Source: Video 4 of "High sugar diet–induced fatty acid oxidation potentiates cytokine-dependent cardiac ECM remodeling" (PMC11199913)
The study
The authors rear adult flies on normal food (0.15 M sucrose) or a high-sugar diet (1 M sucrose) and use genetics to ask how diet affects signalling between pericardial cells, fat body and heart, the matrix around the heart, and heart function.

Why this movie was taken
It records heart contraction in a high-sugar-fed fly carrying the pericardial-cell driver dot-Gal4 with tub-Gal80ts but no knockdown transgene. Companion movies show the same genotype on normal food, and a high-sugar-fed fly with upd3 knocked down in pericardial cells. The preparation is a semi-intact adult female, with pericardial cells and fat near the heart removed for a clear view. The single panel shows the second chamber of the cardiac tube in bright-field, 20x water immersion; there is no fluorescent marker, so grey levels are transmitted light only. It was captured at 100 frames per second for 10 s, with stated playback at 100 fps; the file has 300 frames, some repeated, so the real time per frame is uncertain. No clock or scale bar is visible in the frames supplied.

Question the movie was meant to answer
How do the walls of the heart chamber move over time in this fly, and what are the rate and rhythm of its beats?

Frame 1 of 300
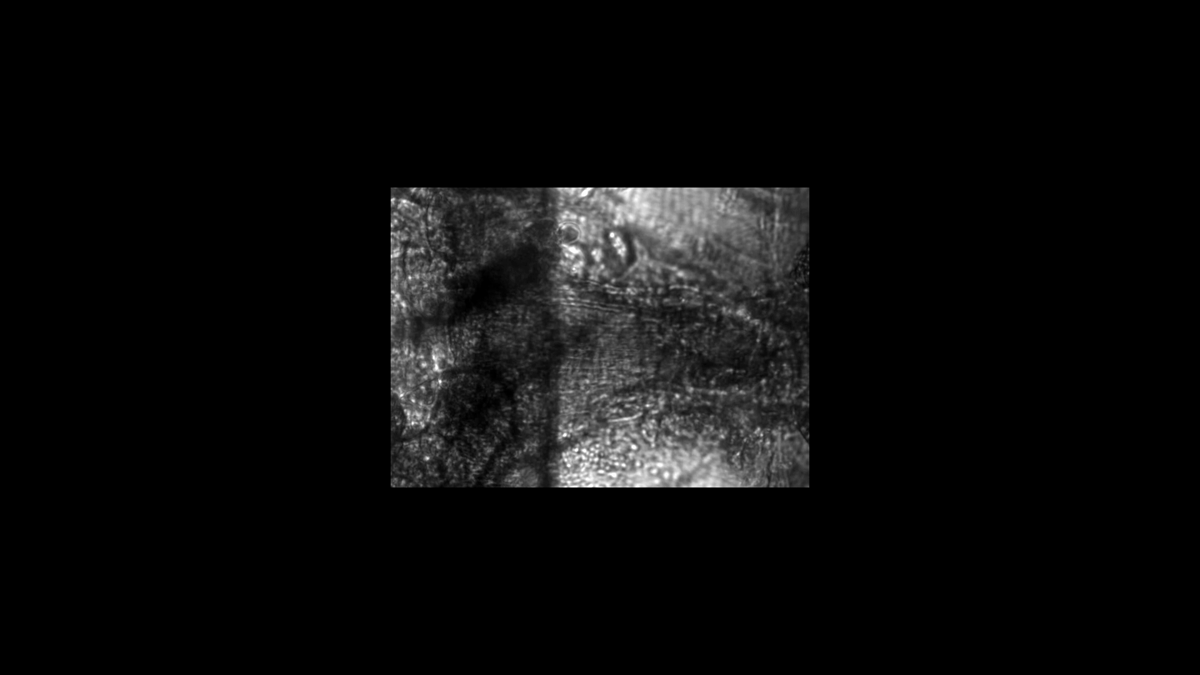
The adult fly heart is a muscular tube along the dorsal midline of the abdomen, built from paired cardiomyocytes that enclose a lumen and pump hemolymph. From other work, its beat is myogenic: pacemaker activity within the tube triggers calcium entry, circular myofibrils narrow the lumen, and relaxation, helped by elastic recoil of the matrix and suspending alary muscles, reopens it so that hemolymph can enter through the valved ostia. Because the preparation is semi-intact, the rhythm should largely reflect the heart itself.

This fly ate high sugar, and its pericardial driver carries no knockdown transgene, so its heart is the diet-stressed reference against which loss of pericardial upd3, a JAK/STAT-activating cytokine, can be judged. The movie tests how far, how fast and how regularly the walls move.

In this frame the second chamber appears open: two roughly parallel, bright-edged walls flank a broad, darker lumen that tapers toward one end. The fine lengthwise striations over the tube are probably the ventral longitudinal muscle layer, and the granular tissue alongside is probably residual fat or body wall. The wide lumen suggests relaxation, but a single frame cannot establish diastole, dilation or arrest; only wall motion in later frames can.

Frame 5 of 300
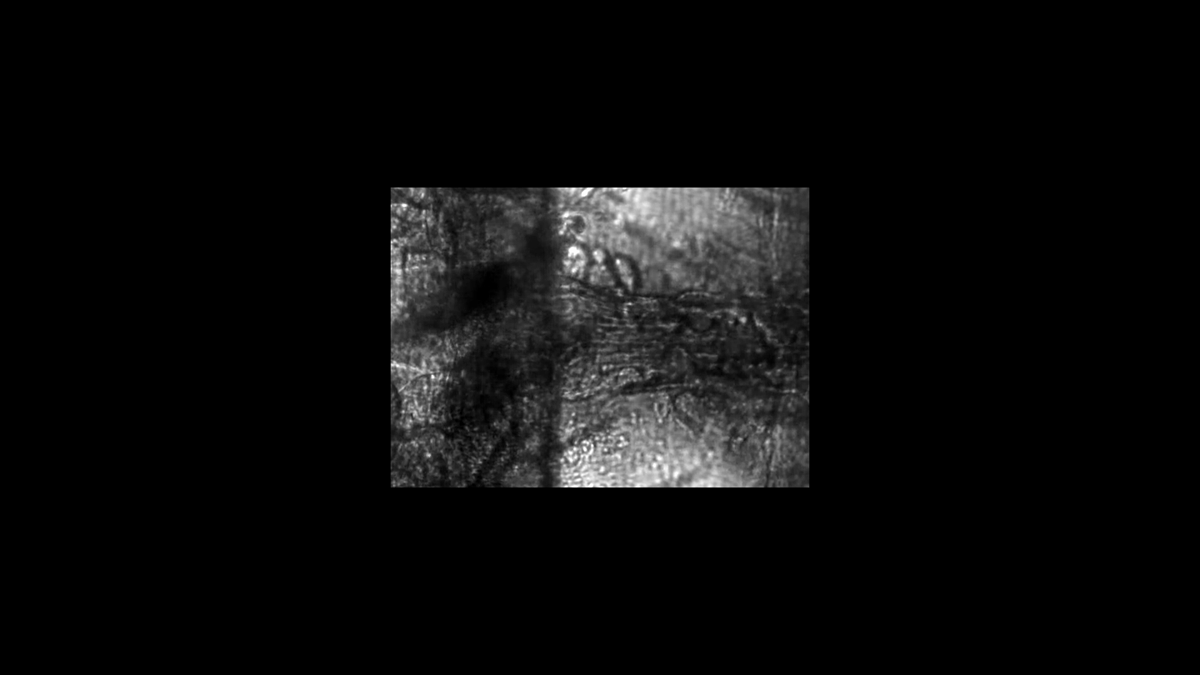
The heart has begun to contract, so the open chamber in the first note was relaxed rather than arrested. The first two frames are unchanged. Both walls then draw toward the midline, most clearly at the wider end of the chamber, and the inward shift is largely complete by the fourth frame, with only small further adjustment by the fifth.

Myofibrils in the cardiomyocytes are probably shortening together after a calcium rise, which would push hemolymph along the tube. Of the rounded bodies beside the heart, only the large oval one is drawn clearly toward it, and it travels much farther than the wall edge beside it. Two smaller bodies hardly move, and the outermost one shifts along the tube and slightly away. The oval body, probably a leftover pericardial or fat cell, is therefore probably tied to the heart by matrix fibres, while its neighbours are held by other tissue. The walls and these bodies also slide a little lengthwise toward the tapered end. A lengthwise pull would fit the helical fibres of the wall known from other work (PMC10822924) or the ventral longitudinal muscle, but a neighbouring segment could also be tugging the tube. The striations look coarser, though a shift in focal depth could cause this.

Whether this is full systole, and how regularly it recurs, needs later frames.

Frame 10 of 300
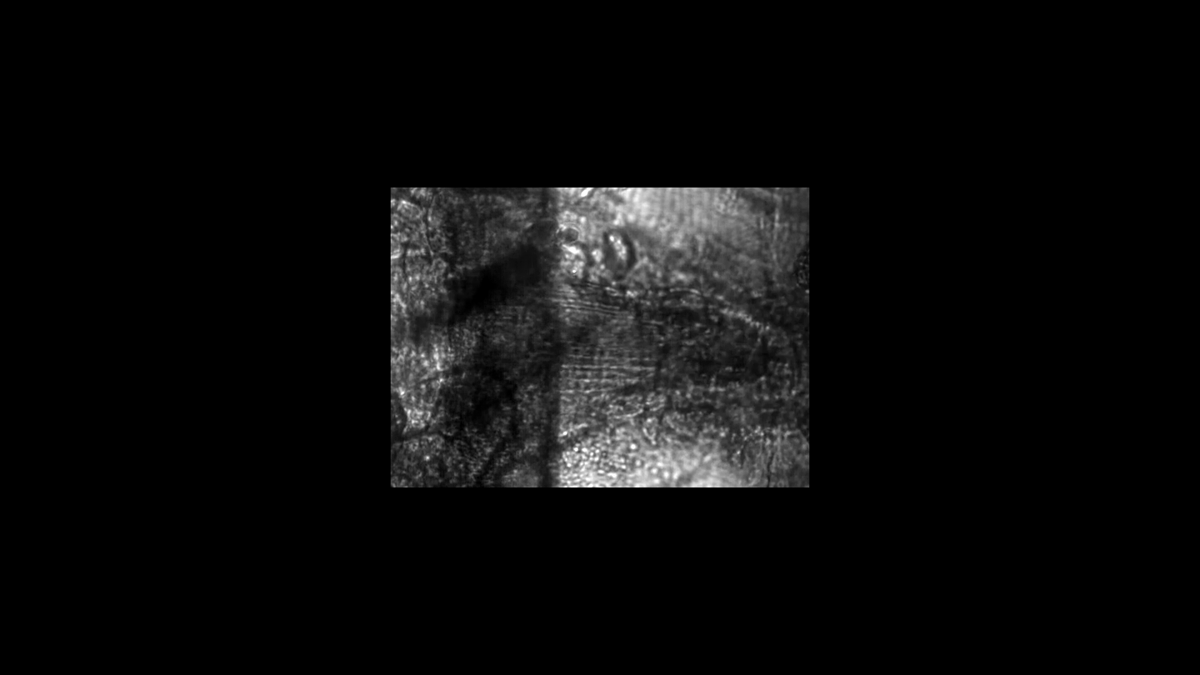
The heart is now relaxing, so the narrowing described in the last note was probably the peak of this contraction. The chamber stays narrow through frame 6, begins to widen at frame 7, and opens most between frames 7 and 9, with smaller adjustment by frame 10. Reopening is not even. By frame 8 the wall opposite the bright, rounded bodies has covered roughly two thirds of its outward path, while the tapered end has hardly moved and the large oval body has returned less than halfway. By frame 10 both walls and the oval body are nearly back, and the opposite wall has travelled farther. The oval body's return with reopening strengthens the case that it is tethered to the heart.

Calcium is probably being pumped back into the sarcoplasmic reticulum by SERCA, releasing the myofibrils so that stretched matrix and suspending alary tissue can pull the walls apart. The late taper may release its cross-bridges later or be pulled less strongly. The wavy striations become straighter and more evenly spread, as expected if the ventral longitudinal layer is drawn out over a wider tube, although focus also shifts. Hemolymph probably refills the lumen, but neither flow nor ostia can be seen.

This contraction and relaxation make up about one beat; rhythm needs further beats.

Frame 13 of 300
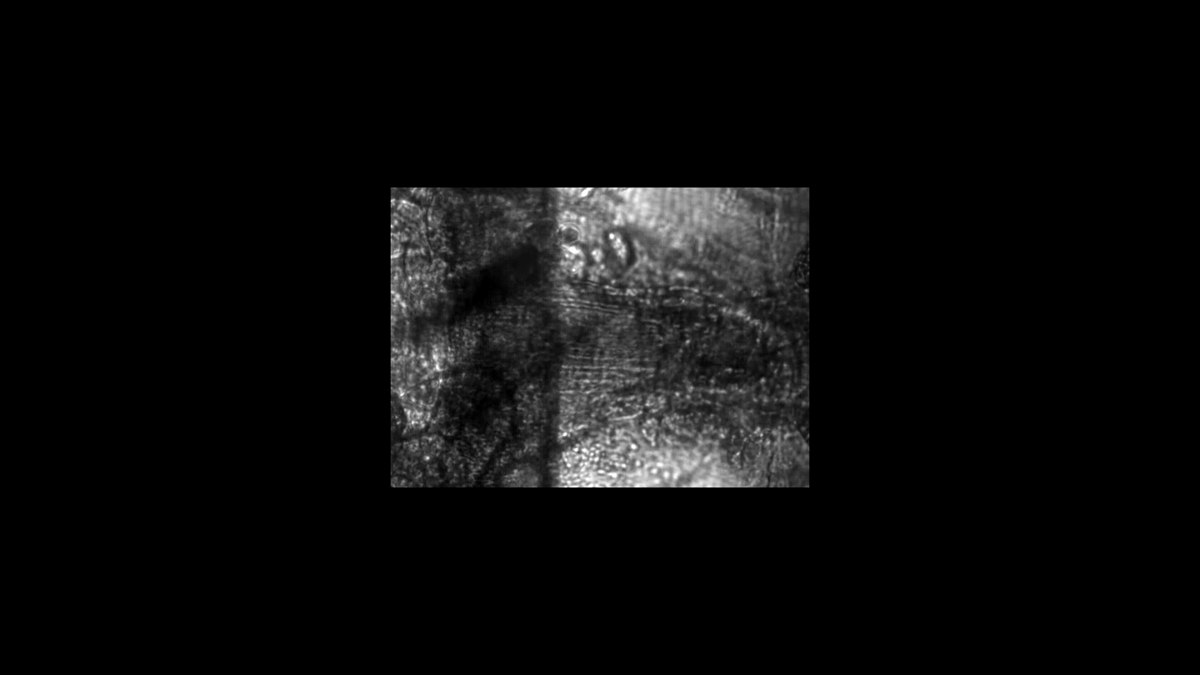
The heart is finishing its relaxation and settling into diastole, with no sign of the next contraction. After the rapid reopening, both walls creep slightly farther outward by about the same small distance, near 1% of the chamber's width on each side, and the large oval body drifts out with its wall. The tapered end rounds out in the same period and by a similarly small amount, mostly by frame 11, so by now it has caught up with the rest of the tube. Frames 12 and 13 are almost identical. The ventral striations stay straight and well spread, so the muscle layer is not being gathered again.

A fast phase followed by a slow tail probably means that most cross-bridges have already detached, leaving passive recoil of matrix and alary muscles, and perhaps hemolymph filling, to stretch the tube until tension balances. The equal creep of the two walls fits such a shared elastic load, and tissue just outside the heart stays almost still, so drift of the preparation does not explain it. The length of this pause before the walls next move inward will begin to show the rhythm.

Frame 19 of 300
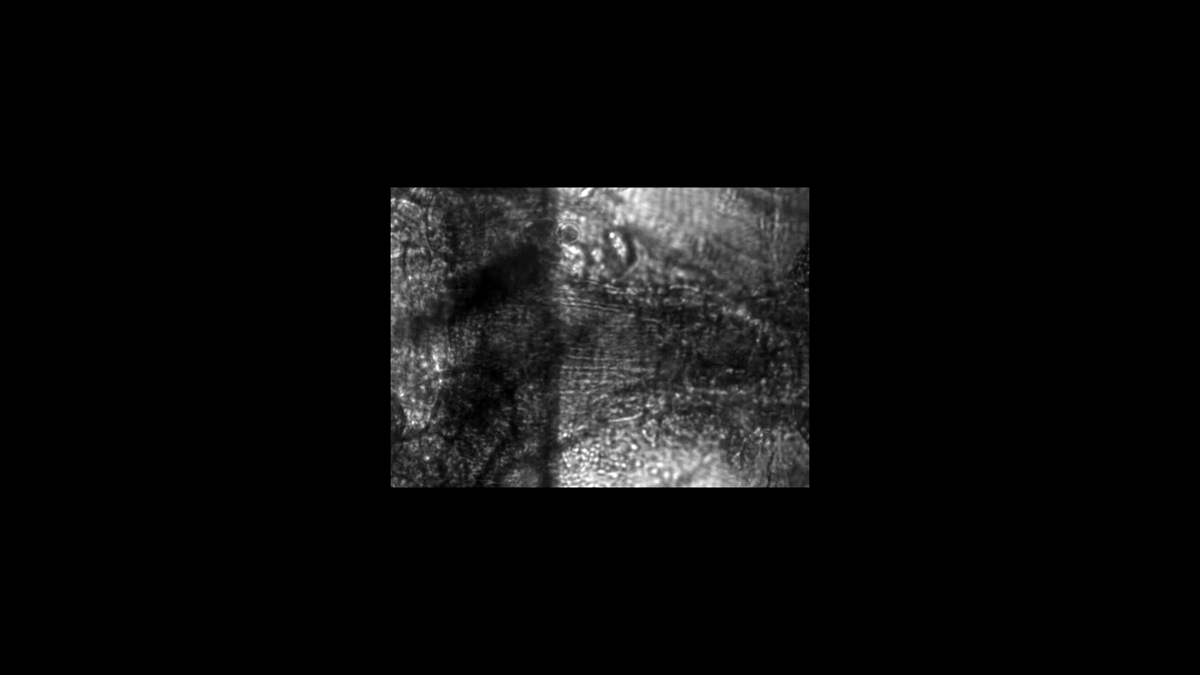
The heart stays in diastole: no new contraction starts, and the second chamber remains wide through frame 19. The large oval body stays out from the midline and the ventral striations stay straight and spread, so neither the circular nor the longitudinal muscle appears to be shortening. Relaxation has not quite stopped, because both walls keep creeping outward by nearly another 1% of the chamber's width each, more slowly than before. A dark wedge inside the tapered end becomes a little more distinct, which could be part of this last stretch or a slight change in focus.

Cardiomyocyte calcium is probably low now, with elastic pull from matrix and alary muscles approaching balance with tension in the tube, while the pacemaker cells drift back toward threshold. The continued creep suggests that the tube is still filling or being stretched during the rest. The chamber has now been near its full width since about frame 9, longer than the contraction and rapid reopening together took. The walls advance steadily through this interval, so the pause is not just a few repeated frames. One pause cannot distinguish a slow, regular rhythm from an irregular one.

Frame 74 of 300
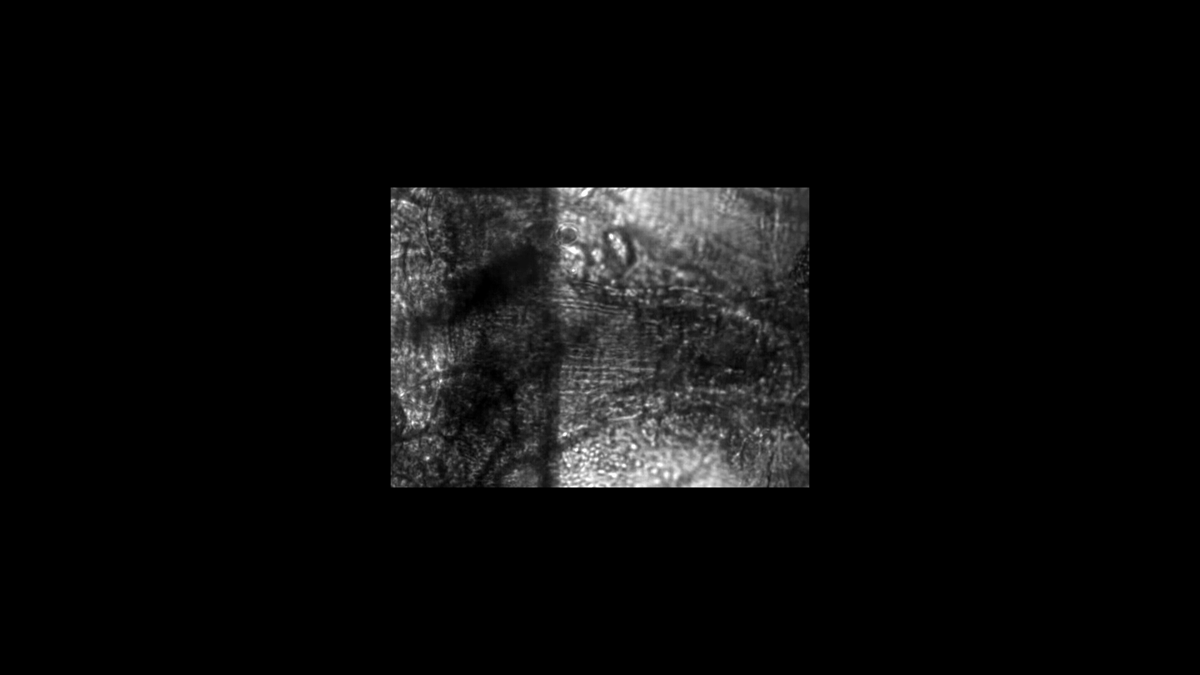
The heart keeps beating but its rhythm breaks once: after contractions starting near frames 20 and 38, a further one starts at about 46, only 8 frames later instead of 17 or 18. The chamber had mostly but not fully reopened at 45 when the walls drew in again, and it narrowed about as much as in other beats. The next contraction starts at 64, a near-normal 18 frames later, so early activation seems to have reset the pacemaker rather than caused a long pause.

The early beat also runs differently. In the ordinary beats tissue beyond the wide end moves first or together with the chamber, but at 46 the chamber and its tapered end move while that tissue lags, and the outermost rounded body is thrown farther aside at 47. The contraction therefore probably starts nearer the tapered end and spreads the other way. Flies are known to alternate anterograde and retrograde beats under nervous control (PMC12965717), so this could be an ectopic beat or a brief switch of direction.

The beat from 64 to 72 is ordinary again, with the tapered end late at 69. At 74 the chamber matches frame 13, the same point in its cycle, so calcium clearance and elastic recoil probably still restore it. High-sugar flies have more arrhythmia in other work (PMC3542070), but this beat alone cannot show its cause.

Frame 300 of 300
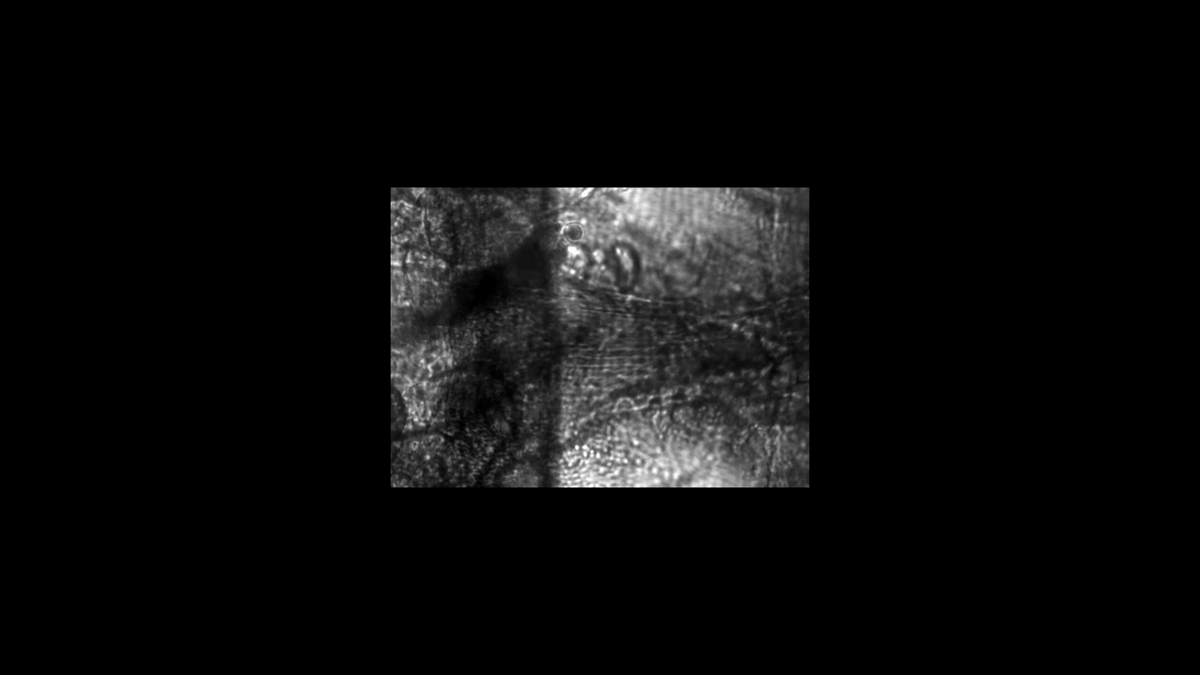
The heart has kept beating to the end, mostly about every 17 frames, but three more beats come early, near frames 157, 197 and 294. The one at 197 starts when the chamber has barely begun to reopen and fuses with the beat before it; that at 294 starts from an almost fully open tube. All reach nearly the usual narrowing, and the first two are followed by near-normal intervals of about 17 and 19 frames, as after the early beat at 46.

Each early beat again reverses the order of movement. In ordinary beats tissue beyond the wide end moves ahead of or with the tapered end; in these it moves clearly after it, and the outlying tissue is jolted as they begin. This makes activation from the tapered side, or from beyond it, the likeliest reading, although a muscle twitch that pulls on the heart could also trigger it.

The last frame catches the final early beat partway through relaxation. The wall opposite the bright bodies, with its scalloped edge, has moved outward while the other wall, the oval body and the taper remain near the midline. Frame 300 closely resembles frame 8, so this unevenness is how the chamber reopens after ordinary beats too, perhaps because cross-bridges detach later or elastic pull is weaker on that side. The same diastolic shape returns between beats, so contraction is preserved while its timing is not.

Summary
The fly heart is a muscular tube. Its cardiomyocytes shorten to narrow the lumen, and elastic matrix and suspending muscles probably help reopen it. Over 300 frames the second chamber contracts 20 times to nearly the same narrow state and returns to nearly the same resting shape. In an ordinary beat the walls close within about 2–3 frames, reopen mostly over the next 3–6, and then creep outward slowly until the next beat (frames 3–19).

Sixteen beats keep an even rhythm, but four come early, starting near frames 46, 157, 197 and 294. In these the order of movement along the tube is reversed. Relaxation is uneven in ordinary and early beats alike: the wall opposite the bright bodies reopens first and the tapered end last, so frame 300 closely resembles frame 8. Calcium, hemolymph flow and valves were not visible.

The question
Wall motion is clear, and so is the rhythm in frames. The 15 ordinary intervals average 17.3 frames (16–19). Early beats follow after about 8, 9, 6 and 9 frames, and the beats after the first three come about 18, 17 and 19 frames later. If the file spans the stated 10 s, this is about 2 beats per second with an ordinary cycle near 0.58 s, but uncertain frame timing leaves the absolute rate open.

The spread of intervals divided by their median, an arrhythmia index used in other work (PMC3542070), is about 0.23 here. By the same measure the companion fly of this genotype on normal food gives about 0.04, with 18 beats and none early. A second high-sugar fly of this genotype is also irregular, near 0.19. The upd3-knockdown high-sugar fly has one early beat in 15 and gives about 0.13. This order fits more arrhythmia on high sugar and a partial effect of upd3 loss, but one short movie per fly cannot establish either.

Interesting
1. Early beats appear to run the other way. In all 16 ordinary beats tissue beyond the wide end moves before or with the tapered end; in the four early ones it moves after it. An ectopic pacemaker or a brief switch between the anterograde and retrograde beats known in flies (PMC12965717) could explain this. The reversal is clear in this movie, the cause uncertain. Test by calcium imaging along the whole heart, with and without silencing cardiac nerves.

2. Early beats reset the rhythm: the next beat follows at close to the ordinary interval, without a long compensatory pause, and an early contraction is about as deep as any other. Moderate confidence, since there are only three such intervals. Test with timed optogenetic pacing at each phase of the cycle.

3. Tissue farther from the heart is displaced more strongly as each early beat begins, beyond its small shift at every beat. Reversed contraction could tug it differently, or a body-wall or alary muscle twitch could set off the beat. Test by imaging these muscles and the heart together.

4. The tapered end reopens late in ordinary and early beats (frames 8, 69, 300). Local stiffness, valve structure or slower calcium clearance could explain this. Low to moderate confidence, because focus also shifts. Test with labelled matrix and myofibrils, regional calcium decay and cutting the tethers, on both diets.

